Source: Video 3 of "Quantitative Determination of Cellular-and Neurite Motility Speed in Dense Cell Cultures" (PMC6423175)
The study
The authors develop software (SynoQuant) that measures the overall speed of movement of cells and cell processes in time-lapse images where single cells are hard to track. Two measures are compared: DiffMove (counts pixels whose brightness changes between successive frames) and COPRAMove (correlation between successive frames, corrected by an image ratio).

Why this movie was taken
It is a test field for both measures. It shows a primary hippocampal culture from newborn Wistar rats, a mixture of neurons and glia including microglia, with no drug treatment mentioned. Imaging is phase contrast in an incubation microscope, without a fluorescent marker; the grey images appear digitally processed, with many cells and processes bright on darker grey. Cell types are not labelled. Images in these cultures were taken every 15 min over about 48 h, which fits the 192 frames. Inset graphs plot DiffMove (lower left, "Move_Dif_threshold 10") and COPRAMove (lower right) against what appears to be frame number. No scale bar.

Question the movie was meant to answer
How do the cells and their processes move and change over the recording, and how do the two motility measures follow this?

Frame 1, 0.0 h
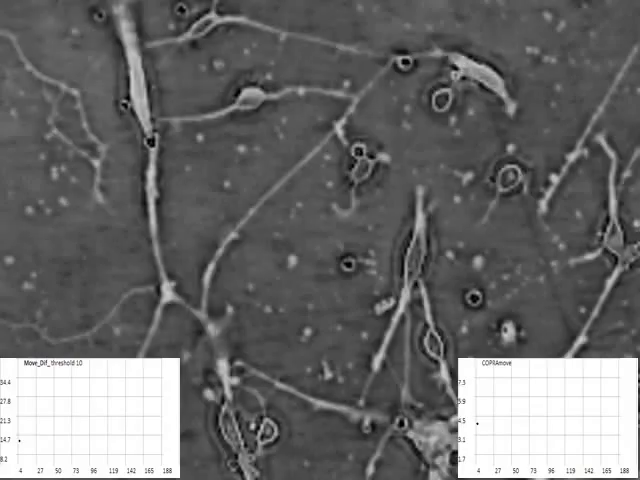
This is a sparse living network of newborn rat hippocampal cells, in which neurons and glia, microglia included, share one surface. Cell types are unlabelled, so shape is the only guide. Neurons typically extend neurites whose actin-rich growth cones probe the substrate while microtubules stabilise the shaft behind. In other cultures, microglia crawl and reshape within minutes to hours, whereas established neurites under tension stay fairly still. Both motility measures pool all of this: advancing tips, sliding somata, and drifting debris too.

The culture has already built its connections. Long, nearly straight processes link distant cells and meet at branch points, which suggests they are attached at both ends and under tension. A bipolar cell with an oval soma and two opposite processes is probably a neuron or a migrating precursor. The thick, spindle-shaped cells could be glia. Small round cells with one short process or none may be microglia, immature cells or poorly attached cells. A thin, kinked, branching process ends freely in the open area beside the thickest spindle cell, making it a good candidate for growth or retraction. Scattered particles are probably debris that phagocytes could clear. One frame cannot show movement, and each graph holds only its starting point.

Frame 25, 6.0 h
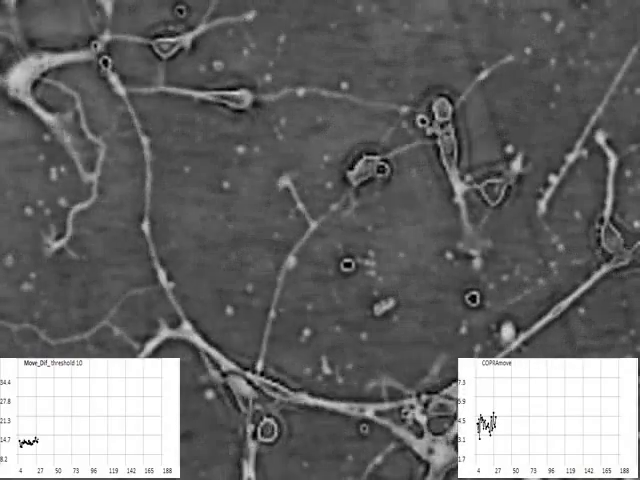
The network is rebuilding itself through cell crawling, neurite growth and cable rearrangement. The thick spindle cell leaves the long process it lay along, trying several branches before swinging away and sending a new arm to the neighbouring thin neurite. Such branching and repolarising fits a migrating glial cell, possibly microglial, probably driven by actin protrusion and myosin contraction. That thin neurite loses a side branch within about three hours while its tip advances steadily to a splayed growth cone, confirming it as a growing process.

The forked cell clears its site within the first hour, apparently joining the lower cluster, where processes thicken into a cable, probably by zippering together. The central neurite shifts its lower junction along this cable, bows and gains a side branch, so my earlier expectation that established processes stay fairly still was too strong. DiffMove stays nearly flat and COPRAMove fluctuates without a clear trend, suggesting that motility is sustained overall although individual cells move in bursts.

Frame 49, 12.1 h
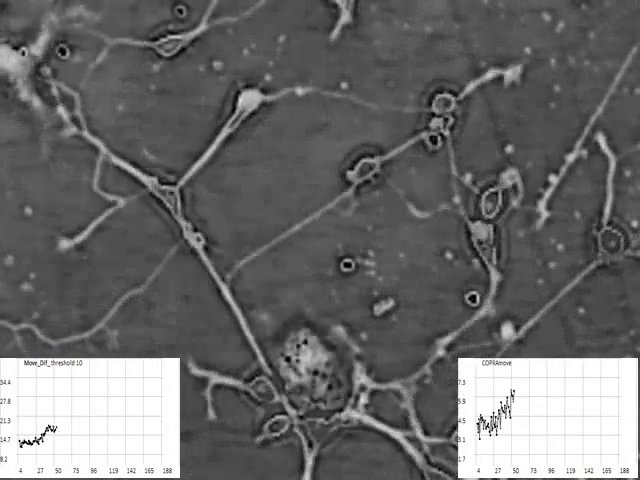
A fast, broad, granular cell now patrols the culture. Its amoeboid body, shifting veil-like margin and dark vacuoles suggest a phagocytic microglial cell or macrophage, a better candidate than the spindle cell or small round cells I proposed earlier; in label-free hippocampal co-cultures microglia are also granular, often vacuolated and far more motile than astrocytes [PMC4768090]. It can be followed from frame to frame. It arrives from open ground beside the lower cluster at about 8.5 h, is among the cluster's cells at 9.0 h, climbs along the left cable and slips beyond it by 9.8 h, recrosses it near 10.3 h, sweeps the open centre and is back at the cluster by 12 h. More than half of 22 stationary particles along its path disappear, against one of 31 on the untouched right side, which fits engulfment, although sweeping aside is possible. The central neurite's side branch curls, then is gone when this cell is nearby; retraction or removal are both possible.

The bowed left cable pulls nearly straight between 7 and 8 h, probably because tension rose or a lower attachment gave way. Small somata then glide up it, as if using it as a track, and the central neurite's junction moves up too. On the right, a spindle soma travels down its process, then links to the lower cluster.

Both measures climb from about 8–9 h, probably driven largely by the granular cell; DiffMove then levels off.

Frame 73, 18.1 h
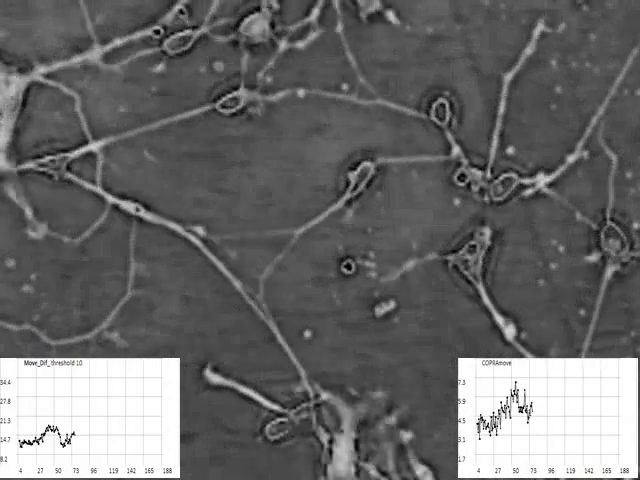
The lower cluster contracts out of this field while tension and adhesion reorganise the remaining network. The granular phagocyte elongates from 12.3 h and has crawled into the cluster by 13.3 h. Between 13.8 and 14.1 h the cluster's upper edge drops below the field within one interval; a wider recording of the same culture shows its cells gathered just beneath, so this is contraction of a cohesive cell group rather than cell loss. DiffMove falls slightly below its starting level, supporting that cell group as the driver of its rise; COPRAMove also drops but stays above its early level.

On the right, the spindle cell loses its long lower process as the cluster pulls away, then grows a new one downward from about 14.6 h. A round particle beside it moves to the soma between 15 and 16 h and stays distinct at the cell's edge until about 17.6 h. The cell therefore carries it rather than clearly engulfing it, and the dark vacuoles alone only hint that this cell may be microglial too.

The left cable's junction slides toward the upper-left cluster, fastest after 15 h, probably through adhesive zippering. An oval soma glides outward along the branch, resembling neuronal migration. Upper-right somata move down and join the oblique neurite, while an upward process lengthens. New cells arrive above and, by 17–18 h, climb back from below, as DiffMove partly recovers.

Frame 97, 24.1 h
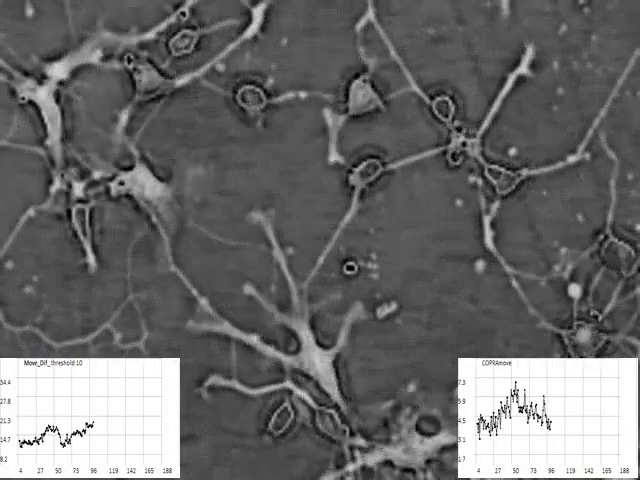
Large motile cells repopulate the network and remodel its cables. At the lower cluster, a thick cell climbs the cable from about 19 h and becomes multipolar, extending blunt, broad-tipped arms along the central neurite and into open space. This resembles a glial cell or precursor and probably reflects actin-driven protrusion. Beside it, a curled cell flattens and later shows a large vacuole; I cannot tell whether it is the earlier phagocyte.

On the left, a broad vacuolated cell extends a sheet along the oblique branch by 22 h, which narrows to a thick arm at 22.4 h. A cell body then slides down into this arm by about 23 h and throws out ruffles ahead, so a soma appears to follow its leading process while other cytoplasm stays above. The branch loses its link to the oval soma, perhaps through pulling by this cell.

The right spindle cell runs down its process between 20 and 21 h, leaving a thin strand to the upper somata, which have shifted upward. The round particle rides on its flank from about 19 h and is left behind on the strand after 21 h, which argues against engulfment. Another cell descends from above between 20 and 22 h and settles on the upper neurite.

DiffMove passes its first peak, but COPRAMove falls after a brief spike near 22 h, perhaps because larger cells change more pixels while frame-to-frame correlation stays high.

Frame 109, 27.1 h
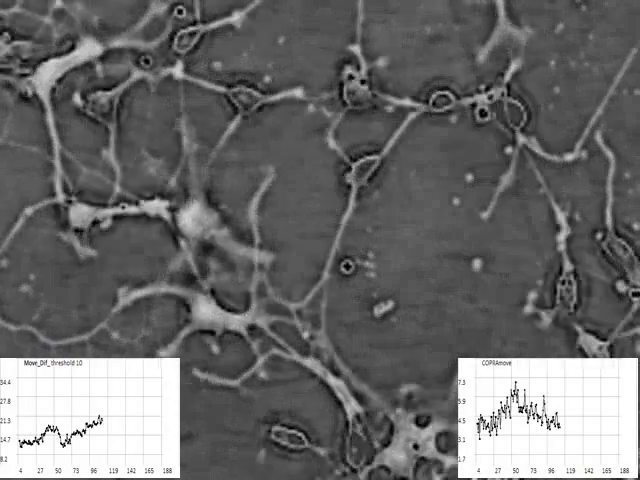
The multipolar cell is migrating by moving its soma into one of its own arms. The arm along the oblique branch thickens first, from about 25 h; the cell body then slides into it, fastest after 26 h, while a short competing arm thins and disappears. A new leading arm curves ahead and thin strands remain toward the lower cluster. Its upward arm lets go of the central neurite near 26.5 h, freeing the cell on that side. Actin-driven traction in front and myosin contraction behind would probably account for this.

Nearby, the vacuolated cell rounds up by 25.6 h, then extends a broad arm toward the multipolar cell. Rounding could precede division, but no split is visible and it respreads.

The upper oval soma regains a link to the left network, joining a chain of cells. The central neurite's upper junction shifts leftward between 26.1 and 26.6 h, probably by zippering. On the right, a soma climbs from the lower cluster.

DiffMove rises further while COPRAMove stays low, extending their divergence.

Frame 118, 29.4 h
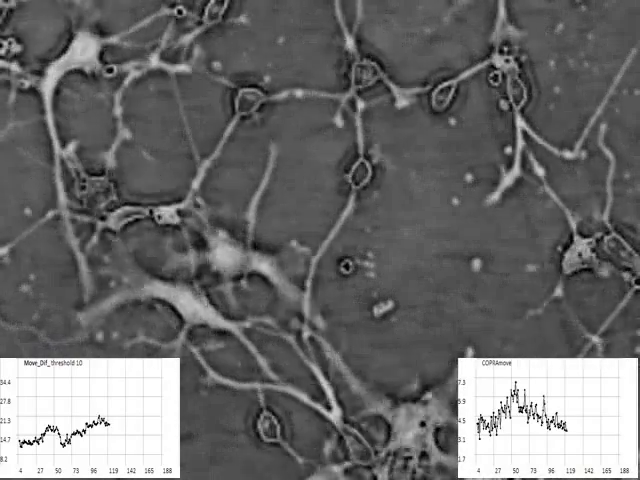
Cells are still moving by sending their bodies along existing processes, and strands are closing together, which simplifies the network between them. On the left, a soma elongates down its own process from 27.6 h, slides along it and reaches the horizontal cable by 28.1 h, then rounds and flattens. This looks like nucleus-and-cytoplasm translocation behind an anchored leading process, probably driven by actomyosin and microtubule motors. As it arrives, the soma at the cable's left end draws inward, and the left cable gains a free lower end.

The multipolar cell keeps advancing into its now broader leading arm while its trailing processes lengthen. The vacuolated cell instead moves toward the central neurite and reaches its lower junction.

The two upper branches of that neurite close into one strand by 29.2 h, giving the clearest view yet of zippering; in olfactory axon cultures, adhesion drives such closure and tension opposes it [PMC5478281]. The oval soma gains a firm rightward link while its left one thins. On the right, the vacuolated spindle cell spreads against its neighbour.

Both measures ease slightly, although these individual movements continue.

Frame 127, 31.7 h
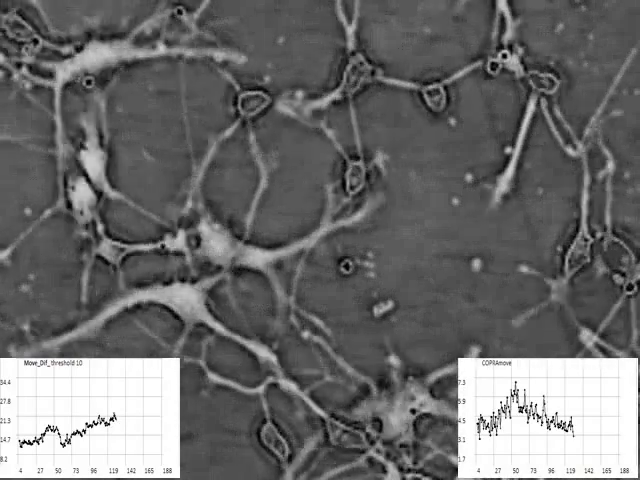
A cell has probably divided within the network, so local proliferation now joins crawling as a source of cells. The flattened soma on the left, the one that reached the horizontal cable at 28.1 h, elongates, thickens by 30.9 h, rounds at 31.2 h and has become two adjoining bodies by 31.4 h, which are compact and similar at 31.7 h. This fits mitotic rounding and cytokinesis, though the moment of splitting falls between frames. If so, this is a dividing precursor or glial cell, not the migrating neuron its earlier translocation suggested. Its thin processes persist throughout, and each body now holds some of them, which may keep daughters anchored.

The vacuolated cell drives a thick arm across the central neurite toward its soma by 30.7 h. The free process nearby joins the upper oval soma after 31.2 h, just as that soma's rightward link breaks and its remnant recoils into a thick stump. The upper-left cell repolarises into a long rightward arm.

DiffMove edges up while COPRAMove dips again.

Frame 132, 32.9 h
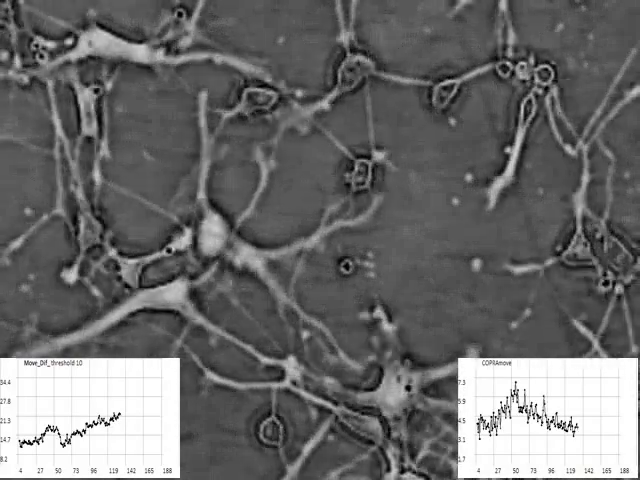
The probable division now looks more convincing, because the two similar bodies separate and respread. The upper one moves toward the upper cable by 32.2 h, while the lower one elongates and slides down its process until it lies flattened at the horizontal cable's left end. Both become thinner and less compact, as expected when daughters rebuild adhesions after mitosis, although a paired migration cannot be fully excluded.

The vacuolated cell compacts its soma while driving an arm along the strand toward the upper oval soma. The arm first uses this strand as a track, then from 32.4 h its tip leaves it and extends straight into open space, leaving the link to the oval soma much thinner. This suggests actin-driven protrusion strong enough to advance without neurite guidance. The neighbouring process has lost its new hold on the oval soma by 31.9 h, so that contact was brief.

On the right, a soma appears to enter the thick, free-ended process, and the star-shaped extension below gives way to one lateral arm.

DiffMove stays high; COPRAMove remains low.

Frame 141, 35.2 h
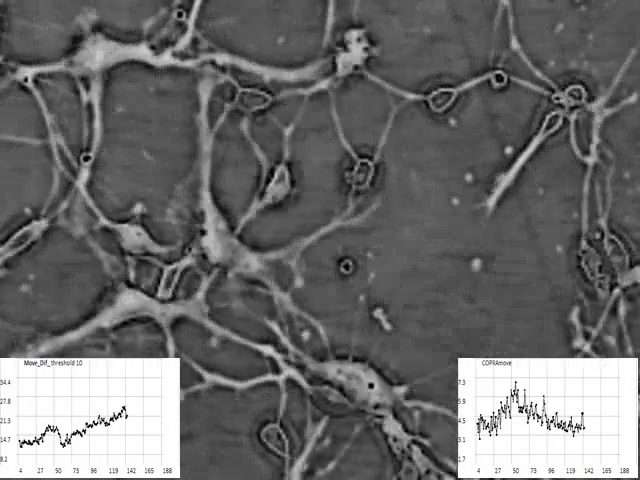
A second probable division occurs, in the soma that has sat at the upper cable's junction above the suspended cell since descending from above near 22 h. It slides out of this junction by 33.7 h, leaving a taut strand fork, rounds within a clear halo at 34.2 h, is two-lobed at 34.4 h and forms two separate bodies by 34.7 h. By 35.2 h a ruffled one is back at the junction and a spindle-shaped one lies beside the process that links the upper oval soma to the vacuolated cell. This fits mitotic rounding, cytokinesis and postmitotic spreading, while the upper oval soma itself stays in place. The parent's strand-guided descent had resembled neuronal migration; a glial cell or precursor now fits better.

The earlier daughters also separate: one slides outward along the left oblique branch, while the other moves toward the vacuolated cell and spreads. That cell flattens as its arm reaches the upper cable by 35.2 h. The lower cluster's large cell, whose upward arm has gripped and turned a debris particle lying there since the start, elongates and withdraws its arms, leaving the particle behind.

DiffMove reaches a new peak, then dips; COPRAMove spikes briefly near 34.4–34.7 h, when the probable daughters separate, though other movements contribute.

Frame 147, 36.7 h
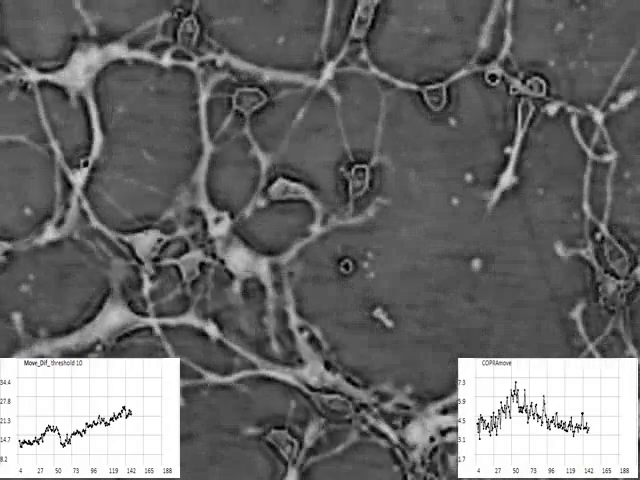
The two probable daughters of the junction soma become migratory, which strengthens the division reading. The ruffled one leaves the junction by 35.4 h, stretches into a spindle and climbs the upward strand, leaving only thin crossing processes behind. Its spindle-shaped sister repolarises below: a blunt bud at 35.4 h becomes a club-tipped arm that bends onto the neighbouring branch by 36.7 h. Actin protrusion probably drives the arm, with adhesion fixing the new contact.

The vacuolated cell resolves into two bodies by 35.9 h, one compact and vacuolated, the other spread. Without visible rounding, two overlapping cells are likelier than division. In the lower cluster a further division is possible: the large cell compacts within a dark halo at 35.4 h, two bodies lie in its place at 35.7 h, and by 35.9 h they draw apart, one down the cable with the large vacuole, the other upward. A hidden neighbouring cell could look the same, so confidence is low.

On the right, the thick free-ended process thins at its base as a bulge moves tipward, suggesting soma or cytoplasm transport. Its anchoring somata shift left after 36.4 h.

DiffMove recovers partly from its dip; COPRAMove returns to its low level.

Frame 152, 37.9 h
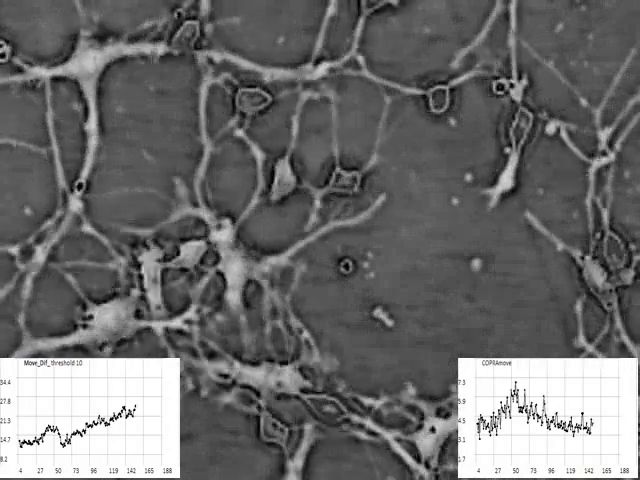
The junction soma's spindle-shaped daughter reverses its polarity within an hour. Its club-tipped arm lets go of the neighbouring branch by 37.4 h, so the adhesion I thought was fixing that contact was temporary. Meanwhile its soma becomes triangular, joins the thin oblique strand above and stretches along it by 37.7 h, leaving a thicker link to the upper cable. This fits an actin-driven protrusion using an existing process as a track. By 37.9 h the suspended cell next to it has tilted and extends a process toward it.

On the right, a soma visibly enters the thick free-ended process from 37.4 h, supporting soma rather than cytoplasm transport. Farther right, a blunt process lengthens steadily into open space.

The two bodies beside the vacuolated cell draw together, then one elongates down a strand to the multipolar cell's rightward arm. That arm retracts to a splayed end, probably under contraction, while the multipolar soma swells and shows vacuoles.

DiffMove reaches a new high; COPRAMove rises only slightly, within its usual fluctuation.

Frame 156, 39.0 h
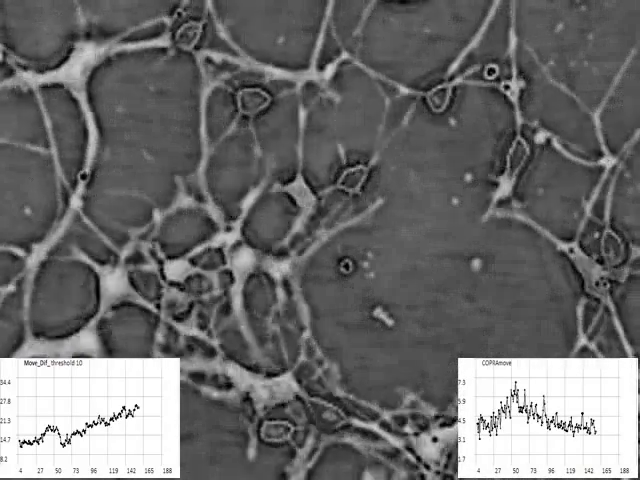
A third probable division occurs, now in the multipolar cell that migrated into its own arm and came to rest near the horizontal cable. Its swollen soma loses its visible vacuoles and elongates by 38.2 h, compacts into a smooth, thick body at 38.5 h with its long leading arm still attached, and is replaced by two bodies at 38.7 h that have separated and respread by 39.0 h. The lower one keeps the leading arm, the upper one holds links to the neighbouring cells. This sequence fits mitotic rounding, cytokinesis and rebuilding of adhesions, and a dividing multipolar cell is more likely a glial cell or precursor than a neuron.

On the right, the blunt process meets the tip of the thick free-ended process by about 38.5 h. They now form one bent link, so outgrowth has bridged the gap.

The junction soma's lower daughter sends an arm downward, while its upward link thins and straightens, suggesting tension. Its suspended neighbour loses its left upper strand. The curved link farther left also gives way, leaving a thick stump.

DiffMove remains near its maximum; COPRAMove dips again.

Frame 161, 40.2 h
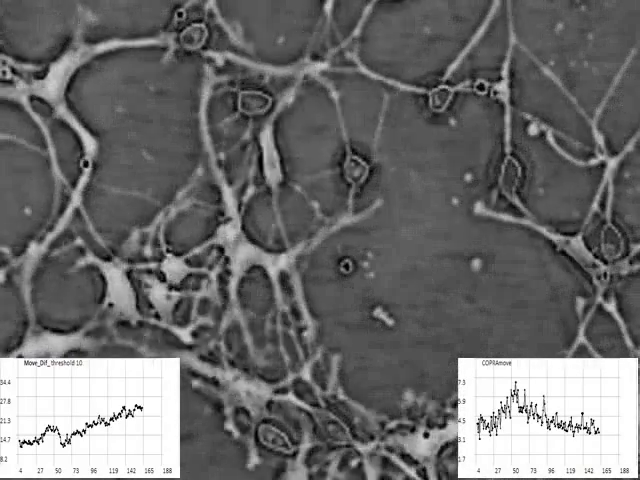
The junction soma's lower daughter becomes migratory again, this time toward the upper cable. It contracts into a smooth rod from 39.2 to 39.7 h, loses its broad link to the suspended neighbour, then stretches quickly into a spindle by 40.2 h, with a thick leading process joined to the cable and a thin trailing strand below. No split is seen, so the compaction probably reflects loss of adhesion and actomyosin contraction before translocation rather than mitosis. The neighbour rounds and now hangs mainly between thin, nearly vertical strands, suggesting tension has redistributed.

On the right, the new bridge rearranges: the soma moves lower and its thin lower process joins the thick process farther back by about 40 h, leaving the blunt tip free again. End-to-end fusion is therefore unlikely; the contact probably slid or was replaced.

Near the horizontal cable, the multipolar cell's upper daughter lengthens downward and broadens while another cell spreads beside it and thin arms probe upward. DiffMove plateaus near its maximum; COPRAMove stays low.

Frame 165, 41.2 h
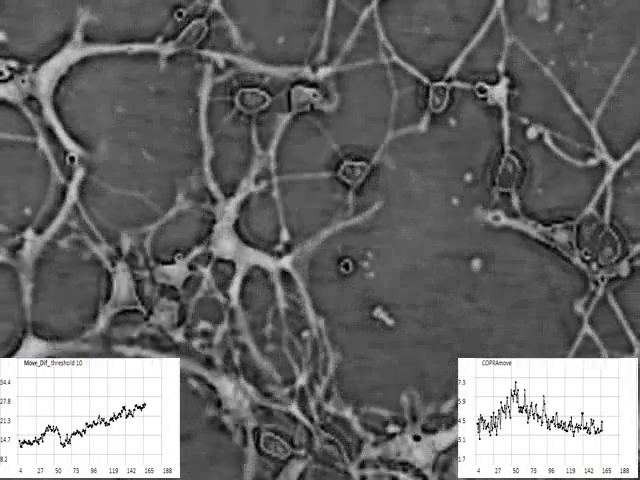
The junction soma's lower daughter finishes its upward migration. Its elongated soma shortens as it moves, becoming a triangular body just below the upper cable by 40.7 h, then a compact, ruffled one with a hooked extension. It leaves thin processes reaching toward the central cluster. This fits actomyosin pulling the soma into its leading process; the late compaction could also precede division, but no split is visible.

Network tension is redistributed nearby. The upper cable's rightward link thins after 40.2 h, and the curved strand beyond it now runs mainly to the junction above. The suspended cell loses its left upper strand, tilts toward the remaining right one, then rounds again by 41.2 h with a straight sideways link to the daughter's trailing processes.

The left cable appears to part at its kink by 41.2 h, although a very thin connection could remain. At the horizontal cable, the broad cell narrows above an arched base, suggesting contraction between two adhesions. DiffMove stays near its maximum; COPRAMove rises at the last point.

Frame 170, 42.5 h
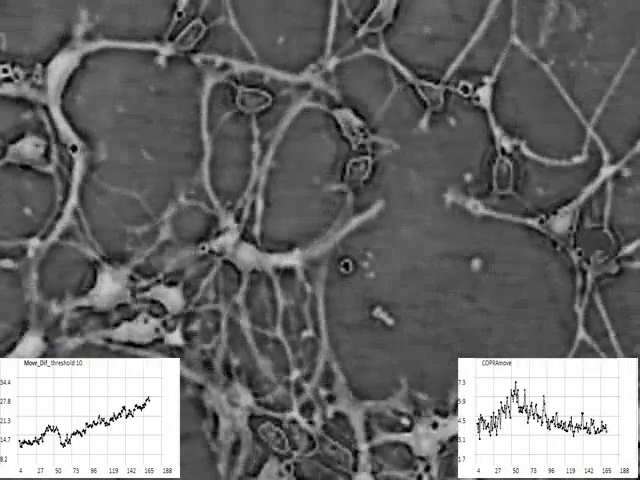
The probable daughter below the upper cable repolarises yet again, so its arrival there was a pause. It lengthens sideways by 41.7 h, then moves down toward the suspended cell and ends just above it with fine protrusions at its front by 42.5 h. An arched process remains behind, consistent with actin-driven advance on a trailing tether. The suspended cell meanwhile loses its sideways link to the daughter's old trailing processes and its upper right strand, leaving stumps, probably as tension shifts.

At the horizontal cable, the broad cell gives up its arched base by 41.7 h and contracts, while two neighbours compact beside it, one vacuolated. Without a clear split, this looks like de-adhesion and regrouping rather than division.

On the right, a curved process with a knobbed tip joins the vertical strand by 42.0 h, and the thick free-ended process advances into open space. The left cable is continuous from 41.5 h, so its apparent break was not lasting.

DiffMove reaches a new high; COPRAMove stays low.

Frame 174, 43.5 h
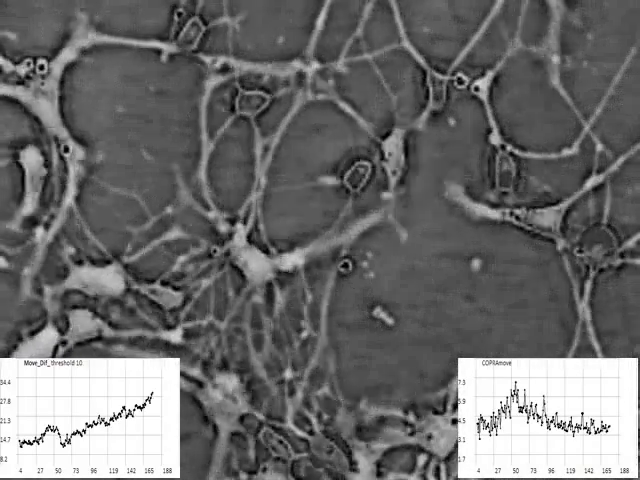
The probable daughter keeps exploring, and this time it bridges two parts of the network. It first stretches sideways, and by 42.7 h its arm reaches the small cell at the right. Its soma then follows, pulls away from the suspended cell and turns downward. A broad front forms by 43.2 h and becomes a thin process meeting the tip of the central cluster's thick arm by 43.5 h. This fits actin protrusion, adhesion and soma translocation, though earlier contacts here were brief. The suspended cell's sideways link is visible again from 42.7 h, so its loss was not lasting.

At the horizontal cable, the vacuolated cell slides away from its right-hand anchor, leaving a thin, straight tether. Its broad neighbour draws in its arms and becomes rod-like, while the third cell flattens and thins. The fine looped processes nearby open into separate branches.

On the right, a soma enlarges the base of the free-ended process. DiffMove climbs to another high; COPRAMove stays low, matching its insensitivity to this remodelling so far.

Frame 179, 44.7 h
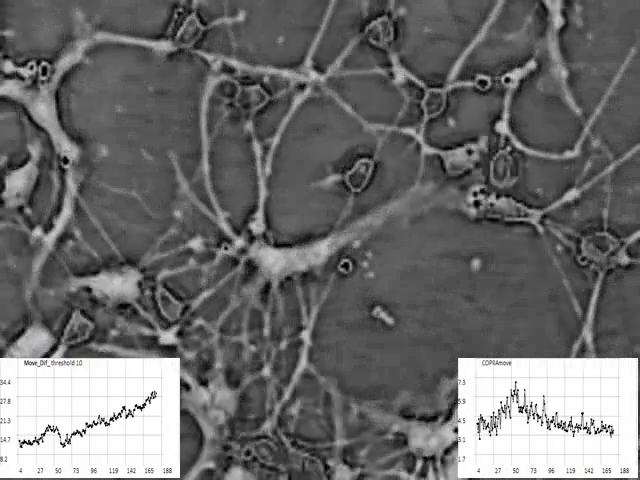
The probable daughter cell crosses to the right-hand network, and its arrival coincides with the end of the thick free-ended process. It leaves the central arm's tip by 43.7 h, so that bridge was brief, and reaches the process at 44.0 h. The process then flattens into a broad veil at 44.2–44.5 h as its own vacuolated soma slides into it, and the veil has largely withdrawn by 44.7 h. Soma translocation into a leading process, a common move in this culture, explains this at least as well as contact-triggered retraction. Meanwhile the central cluster's thick arm keeps lengthening and by 44.7 h nearly spans the gap, showing sustained protrusion without the daughter's guidance.

From above, another soma comes down its strand and rounds at a junction by 44.2 h, suggesting continued immigration. The suspended cell's sideways link is reduced to a stump.

Near the horizontal cable, the third cell becomes upright and elongated, then contracts at 44.7 h, while the lower-left cell loses its thick rightward process and becomes compact. The neighbouring looped processes thin and withdraw, fitting local loss of adhesion.

DiffMove levels off near its maximum; COPRAMove remains low.

